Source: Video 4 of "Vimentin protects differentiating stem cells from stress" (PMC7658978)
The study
The authors delete the intermediate filament protein vimentin from mouse embryonic stem cells (R1 line) by CRISPR/Cas9, and ask what vimentin does in growth, protein misfolding stress, cell division and differentiation.

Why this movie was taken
It is the knockout counterpart of a movie of vimentin-expressing cells. Live vimentin knockout cells carry three lentiviral markers: Synphilin-GFP (green), an aggregation-prone protein used as a model misfolded protein; H2B-iRFP (a histone, marks chromatin; the legend says white, but it appears blue in the frames); and an RFP anti-vimentin chromobody (red), which has no vimentin to bind in these cells. The legend mentions no added stress. The related figure uses differentiating cells, but the legend does not state this. Single panel, apparently a 3D rendering of a confocal stack; printed volume 142.30 × 142.30 × 13.00 µm, z step 1.00 µm. Images were taken 10 min apart; no clock is printed. The file has many repeated frames (about 61 distinct of 183).

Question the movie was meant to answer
When a cell without vimentin divides, how is Synphilin distributed between the two daughter cells?

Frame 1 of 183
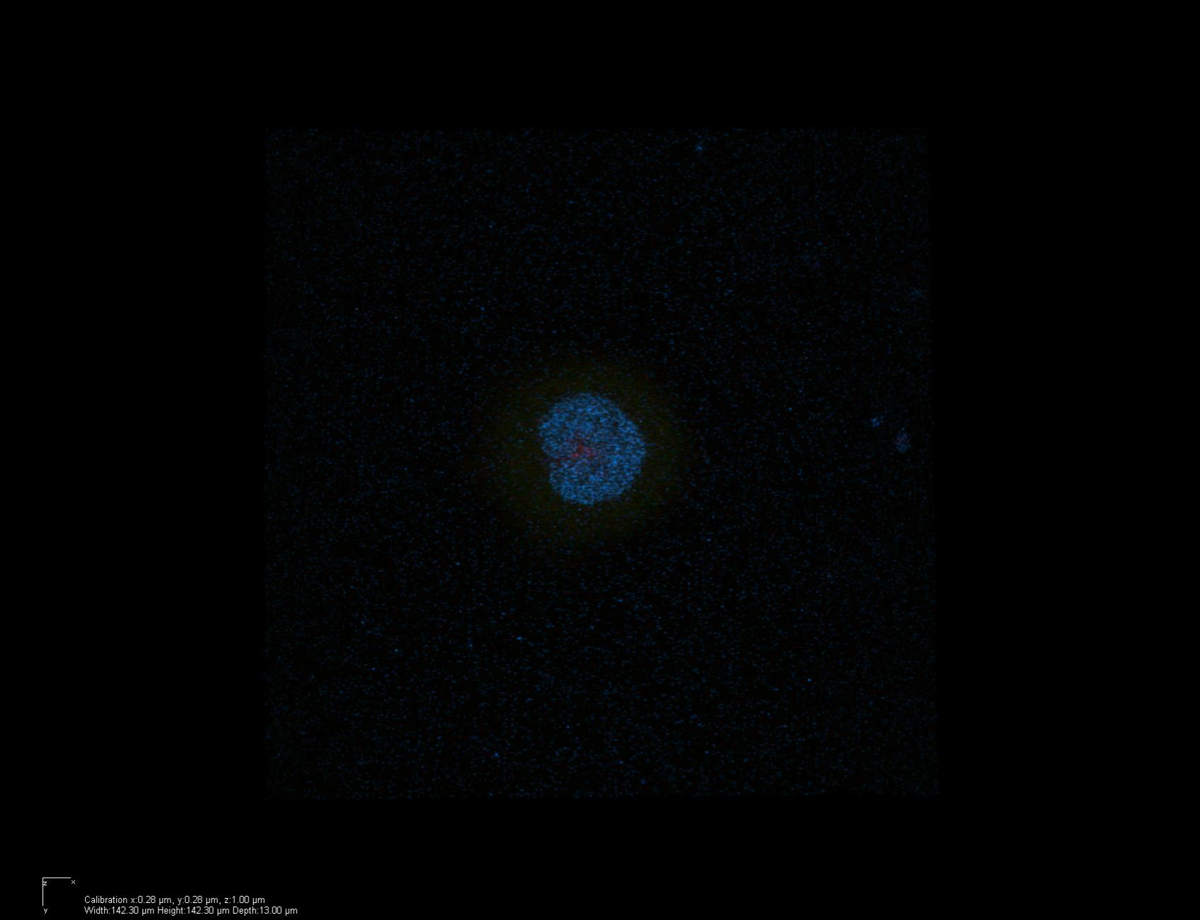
This is a single cell of a mouse embryonic stem cell line that must handle misfolded protein without vimentin. Synphilin-GFP serves as the misfolding-prone cargo, and H2B-iRFP reports chromatin and hence cell-cycle stage. In other cells, misfolded proteins can be carried along microtubules to a deposit beside the centrosome, the aggresome, which vimentin filaments often enclose like a cage. Such a deposit can pass to one daughter at division, sparing the other [PMC1750924]. The experiment asks how Synphilin is shared when that cage cannot form.

The cell is now in interphase: H2B fills a smooth-edged nucleus about 22 µm across, with no condensed chromosomes. That is broad for a stem cell nucleus, so the cell has probably flattened and may be differentiating. The nucleus is indented on one side, a shape often seen where the centrosome and Golgi press against it, though neither is labelled. Synphilin appears only as a faint cytoplasmic haze around the nucleus, with no distinct aggregate, so any misfolded load is still dispersed or below detection. The chromobody channel gives a haze of similar strength over the same cytoplasm, as expected of a probe with no filaments to bind, plus a weak patch near the indentation that overlaps the nucleus in this projection. The patch cannot be a vimentin cage; it may be the chromobody itself clumping or collecting there.

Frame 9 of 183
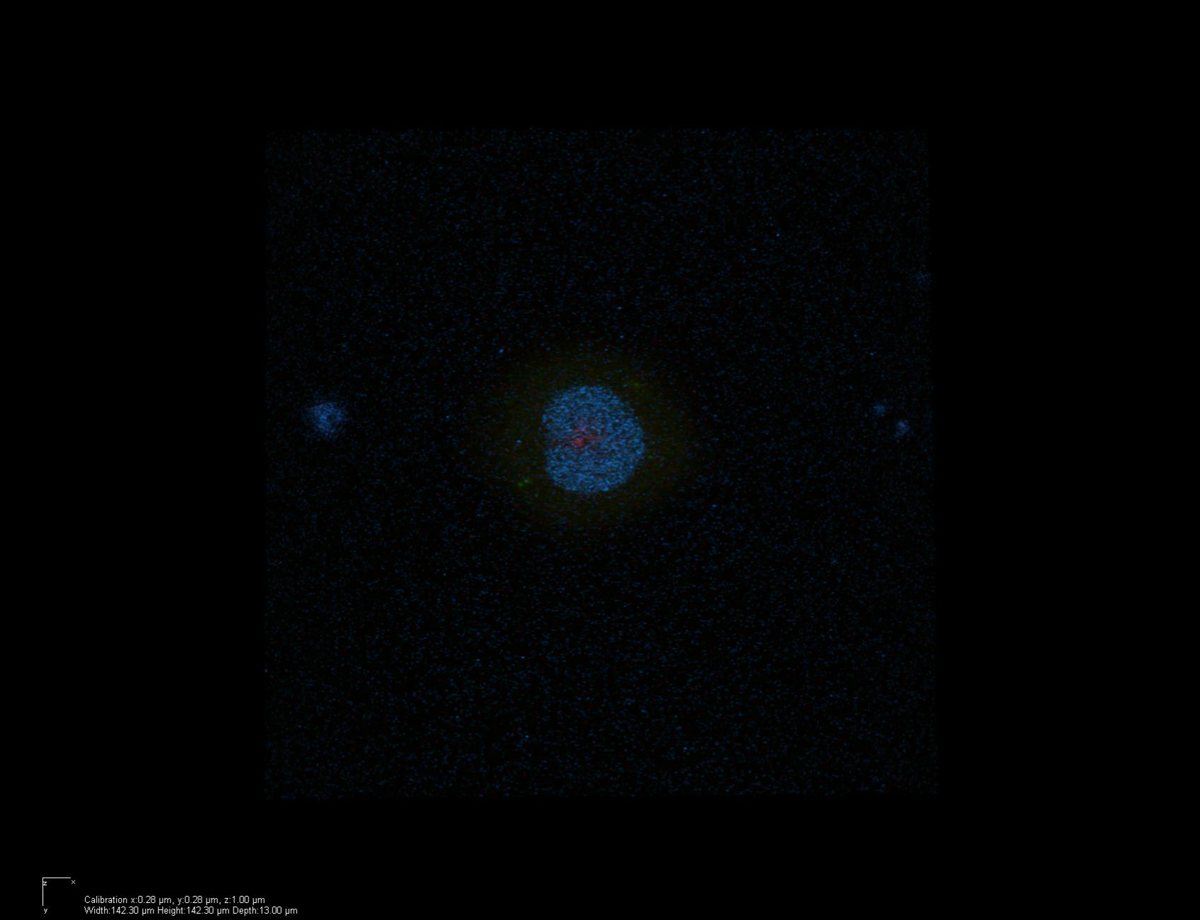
Misfolding-prone Synphilin is beginning to gather into small foci. The cell had only a diffuse haze at the start, but roughly half an hour later a few weak puncta lie in the cytoplasm on different sides of the nucleus, the clearest a pair several micrometres from its edge. They are scattered, not collected at the nuclear indentation where an aggresome might be expected. They probably formed locally as Synphilin molecules stuck together, though small aggregates moving into the imaged volume would look similar. Most Synphilin still appears dispersed, and one time point cannot show whether the foci will last.

The cell remains in interphase: H2B fills a smooth nucleus without condensed chromosomes, and the indentation persists, 1-2 µm deep. The chromobody patch stays near it and looks slightly more compact, with no Synphilin focus gathered there.

A compact H2B-positive body about 7 µm across has appeared more than 50 µm from the nuclear centre. It arrived abruptly, so it is probably a loose dead cell or nuclear fragment, not a product of division.

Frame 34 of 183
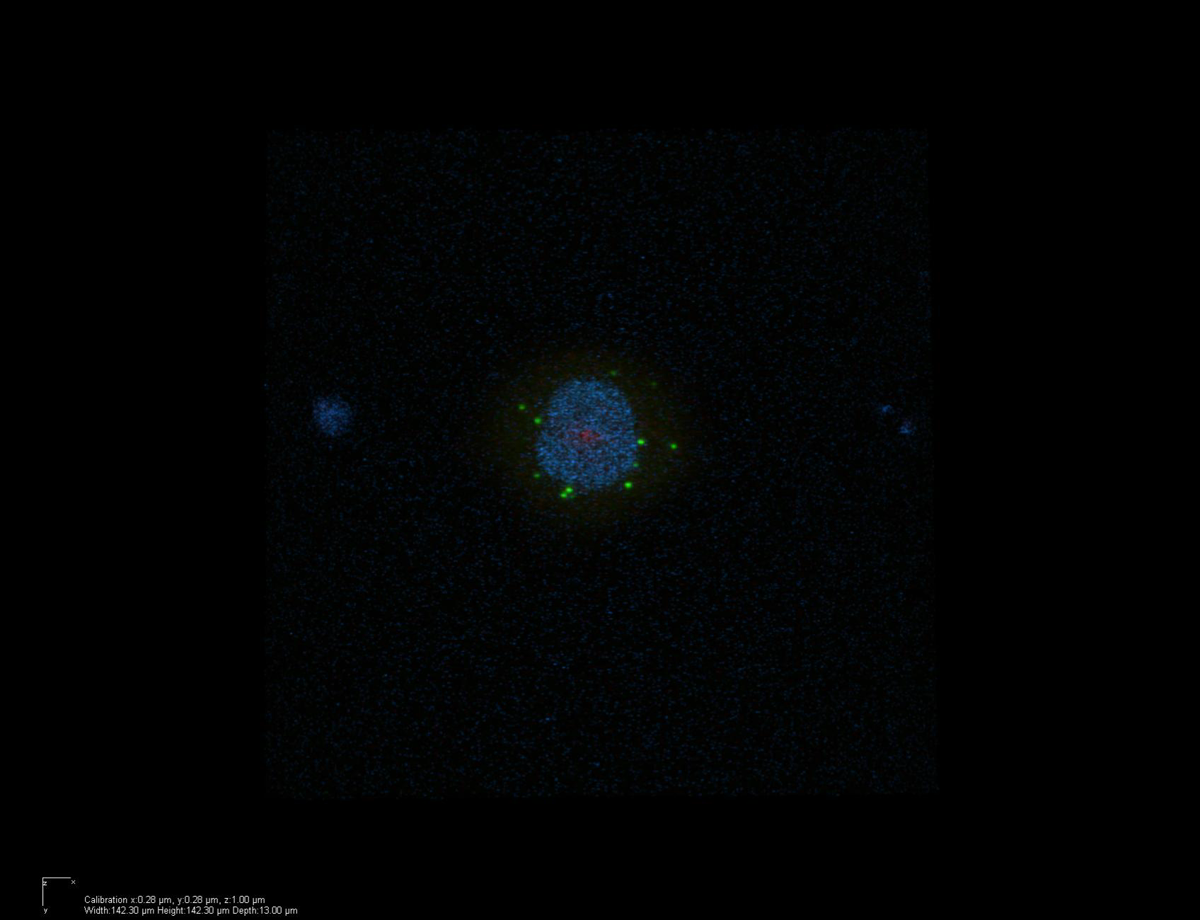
Synphilin is now aggregating steadily. Over about 80 minutes the few weak puncta become roughly ten brighter foci on several sides of the nucleus. They persist and brighten together, which favours continued accretion of Synphilin over aggregates drifting into the imaged volume. The cytoplasmic haze remains, so a dispersed pool is still available to feed them.

The foci also move inward. The original pair travels several micrometres to the nuclear margin, then its two members draw together until they nearly touch, and a focus on the opposite side also reaches the nuclear edge. Dynein pulling along microtubules could do this, as in aggresome formation in other cells, but cytoplasmic flow or cell-shape change could contribute. Despite this, the foci surround the nucleus without forming one dominant deposit, and none gathers at the weak chromobody patch.

The nucleus becomes a smooth oval as its indentation disappears. Without chromosome condensation, the cell is still in interphase, carrying several separate aggregates that a later division would have to share out.

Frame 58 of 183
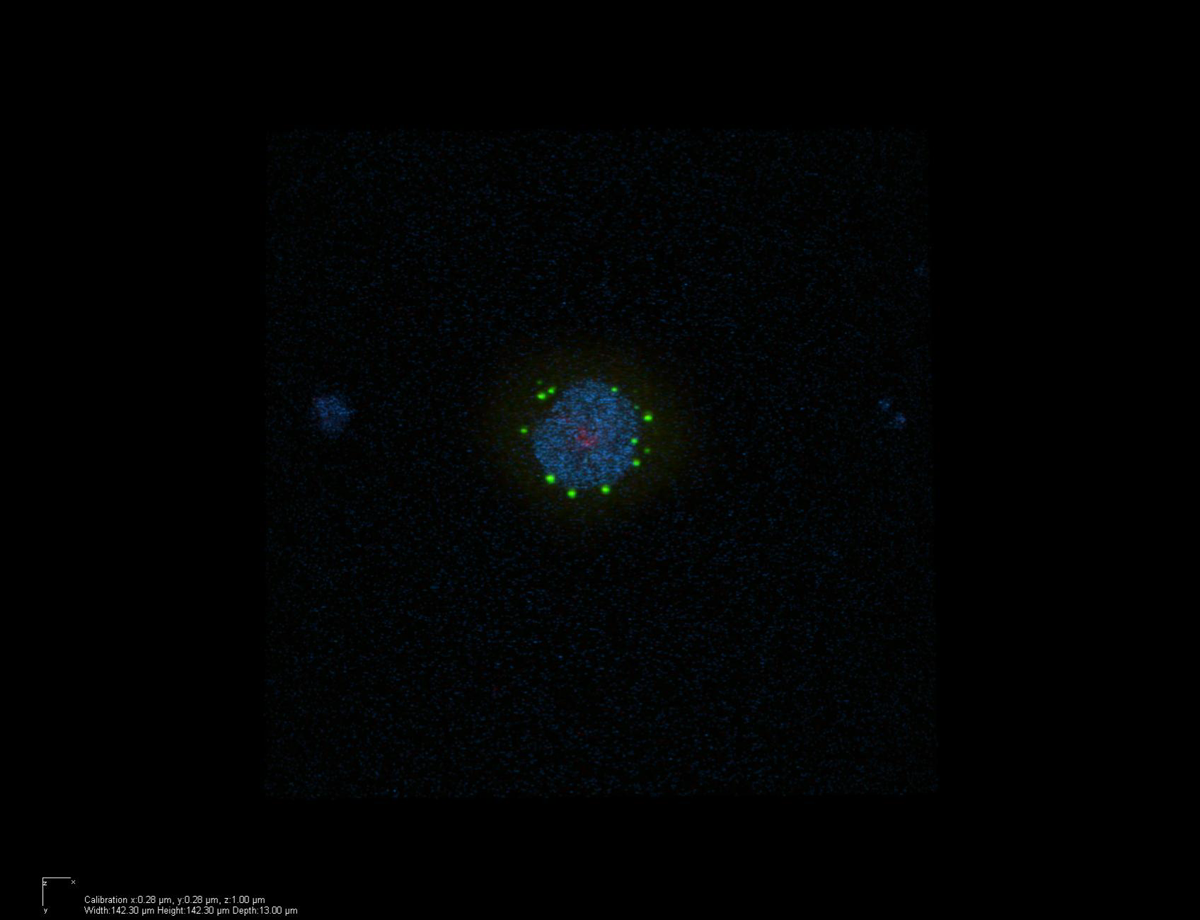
Synphilin aggregation now proceeds more by enlarging existing deposits than by adding new ones. Over about 80 minutes the foci become larger and brighter, while their number rises only from about eleven to twelve or thirteen. Continued capture of soluble Synphilin probably drives this, with some fusion: a small focus beside a larger one vanishes as the larger one grows, though 10-minute sampling cannot prove they merged.

Inward movement continues. An outlying focus reaches the nuclear margin early, and a faint one appears farther out later, so the periphery probably still supplies small aggregates. Yet once near the nucleus the foci spread around its edge, and the earlier close pair no longer stays together. Delivery to the perinuclear zone therefore occurs without vimentin, but gathering into one deposit has not followed; without the vimentin-expressing cell, that cannot be blamed on vimentin loss.

H2B shows no condensation, so the cell remains in interphase. The chromobody patch still overlaps the nucleus and attracts no Synphilin.

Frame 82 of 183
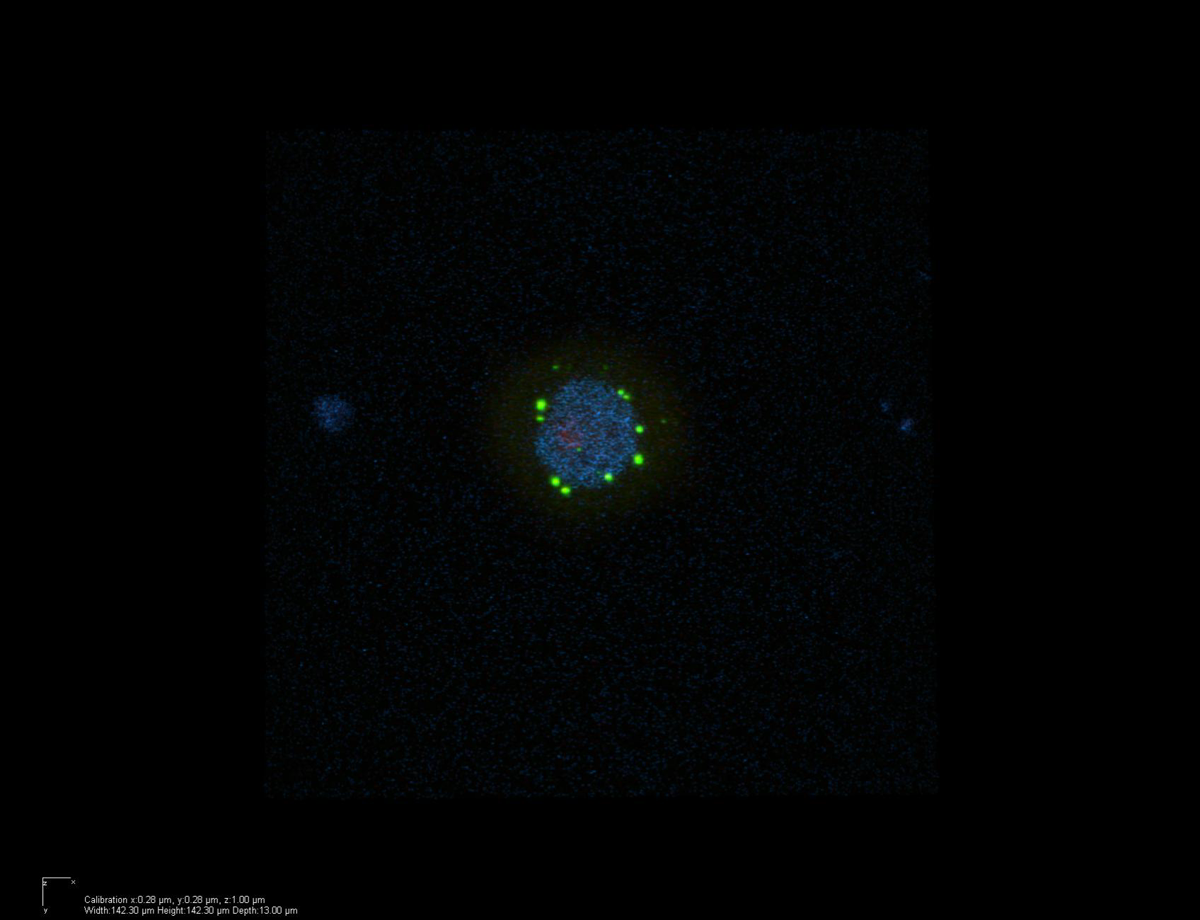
Synphilin deposits are now consolidating locally. Over about 80 minutes the two brighter foci of a cluster at one nuclear shoulder close up and become a single larger deposit. It stays single for the last hour, stronger evidence for fusion than before. On the opposite side contact is often temporary: neighbouring foci touch and part again twice, the second time after about 20 minutes together. Only in the last 10 minutes does a string of three there become two, one of them enlarged. About nine bright foci now line the nucleus, several much larger than before. Coalescence and capture of soluble Synphilin probably both contribute, and neither needs vimentin here. The repeated parting suggests that aggregates can adhere or overlap without merging.

The inward supply continues: a focus once separated from the nucleus reaches its margin and settles beside the fused deposit, while new faint foci appear farther out. Still, the deposits merge with neighbours around the nucleus and do not converge on one site, so no dominant aggresome forms.

H2B remains uncondensed, so the cell is still in interphase. The chromobody patch shifts off-centre over the nucleus; one small Synphilin focus now projects near it, too briefly to show association.

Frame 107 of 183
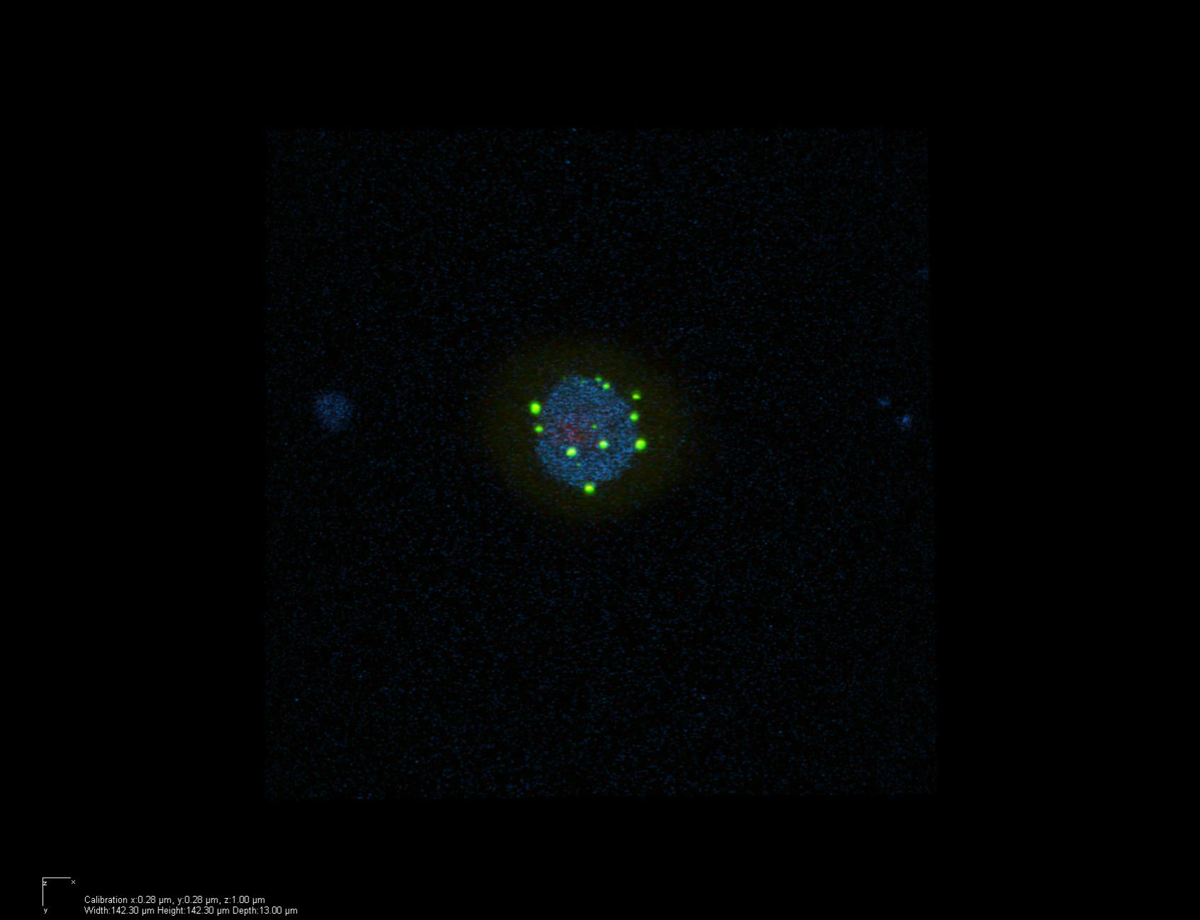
The cell now redistributes its Synphilin deposits around the nucleus more than it adds new ones. Two bright foci from one nuclear margin move roughly 6-7 µm inward over about 80 minutes and now overlap the nucleus, most likely in cytoplasm above or below it. They approach the chromobody patch but stay separate from it and from each other, so this is not yet an aggresome. Such slow net movement could reflect intermittent dynein pulling, drift with the cytoplasm or nuclear turning; the frames cannot separate these.

Small peripheral aggregates keep arriving at the opposite margin. An outlying focus closes on a large deposit and disappears beside it, probably by capture. Meanwhile, a touching pair separates to several micrometres, showing that contact does not always mean fusion. About ten foci remain around the nucleus, without one dominant deposit.

H2B stays uncondensed: still interphase, with no partitioning to judge.

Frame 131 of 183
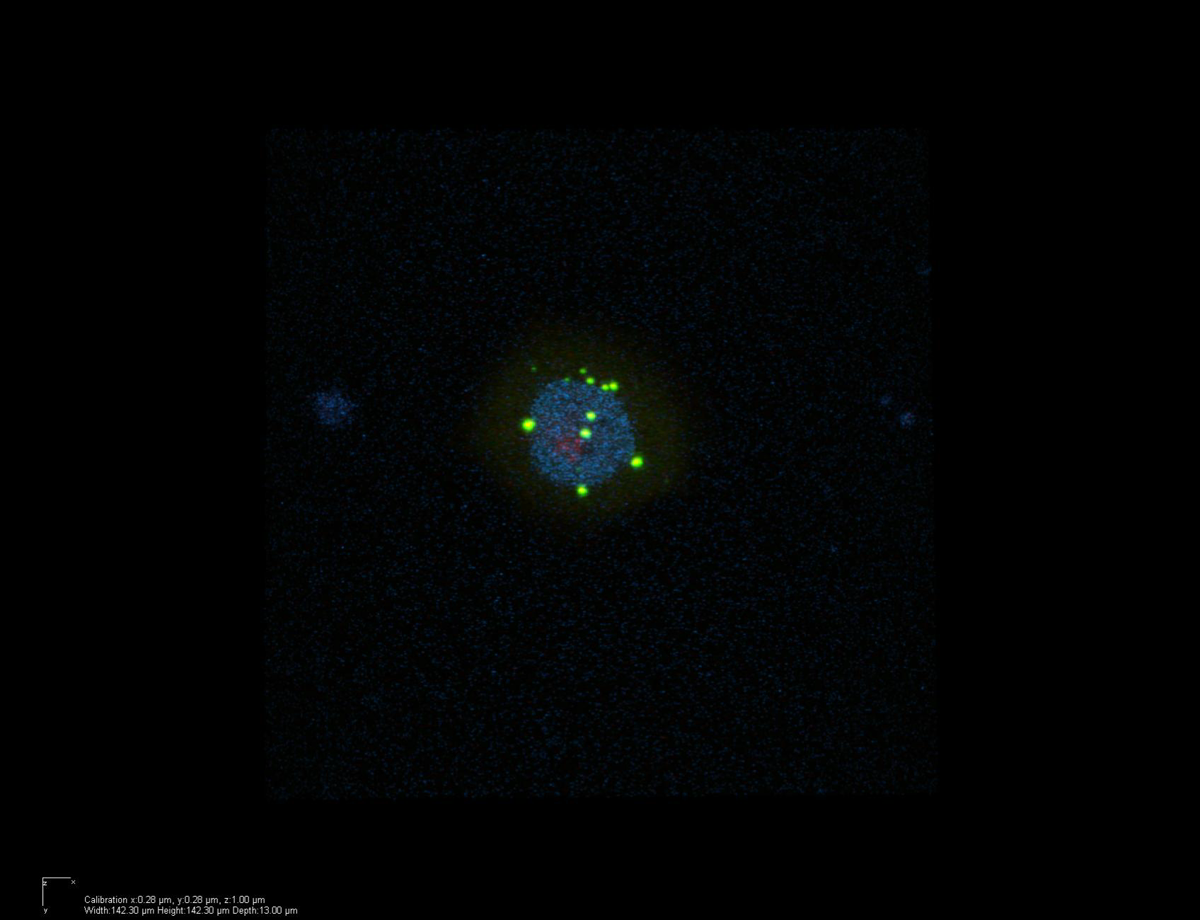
The cell continues to bring neighbouring Synphilin deposits together, but without clear fusion. At one nuclear margin a small focus closes on a larger one, stays against it for about 40 minutes, then only one bright focus is visible. Merging and overlap cannot be told apart: the single focus is scarcely brighter than the larger one was alone, although the brightest foci saturate. On the opposite shoulder, two foci touch, part by about 4 µm, and two foci there now touch again. Contact lasting tens of minutes without clear rounding into one suggests cohesive aggregates rather than freely flowing droplets. The pair overlying the nucleus narrows from about 7 to 3-4 µm yet remains two foci, one perhaps a third focus that moved in.

Foci on opposite margins shift in the same direction while those over the nucleus move the other way, so simple in-plane nuclear turning cannot explain the redistribution. Local transport or cytoplasmic flow is likelier. One deposit now borders the chromobody patch in projection, but most remain spread around the nucleus, and faint foci still appear farther out.

H2B remains uncondensed, so the cell is still in interphase, with several deposits to divide.

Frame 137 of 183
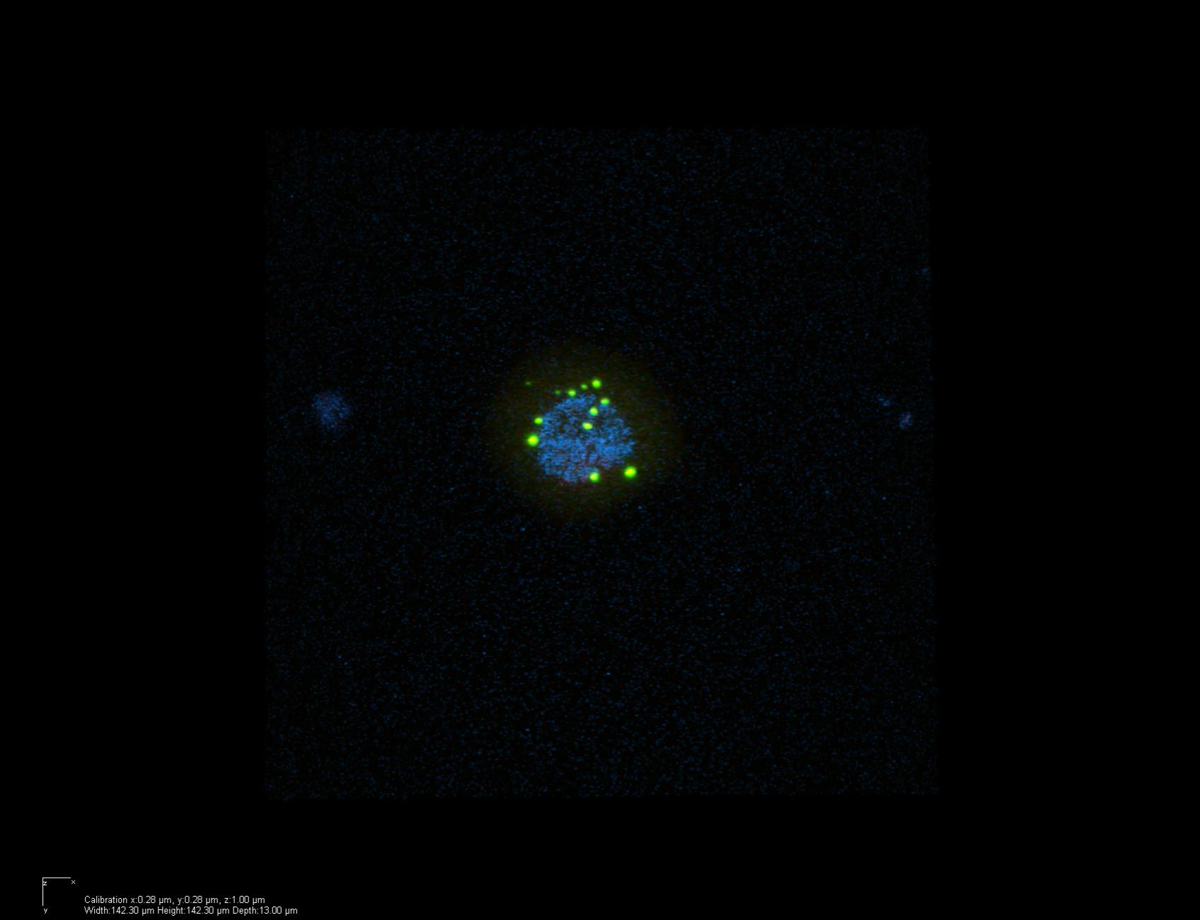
The cell has now entered mitosis. H2B still marked smooth chromatin 10 minutes ago; it now forms brighter, coarse strands with dark gaps and an uneven edge, as expected when condensin compacts chromosomes. The chromatin draws in from about 23 to 19-20 µm across, losing nearly 30% of its projected area, and the Synphilin haze becomes smaller and rounder, consistent with the start of mitotic rounding. With no metaphase plate yet, this is late prophase or early prometaphase; nuclear envelope breakdown is unresolved because the envelope is unlabelled.

About eleven Synphilin foci persist around the chromosomes, so the cell begins division with its load in many pieces. The marginal deposit that looked single resolves into two foci 3-4 µm apart, much as before they met, so they had probably only overlapped or adhered. The touching pair on the opposite shoulder has also separated, by about 4 µm. Rounding and microtubule reorganisation may be moving them.

The compact chromobody patch gives way to weak signal at the chromatin edge and between strands, so it probably disperses with mitotic reorganisation.

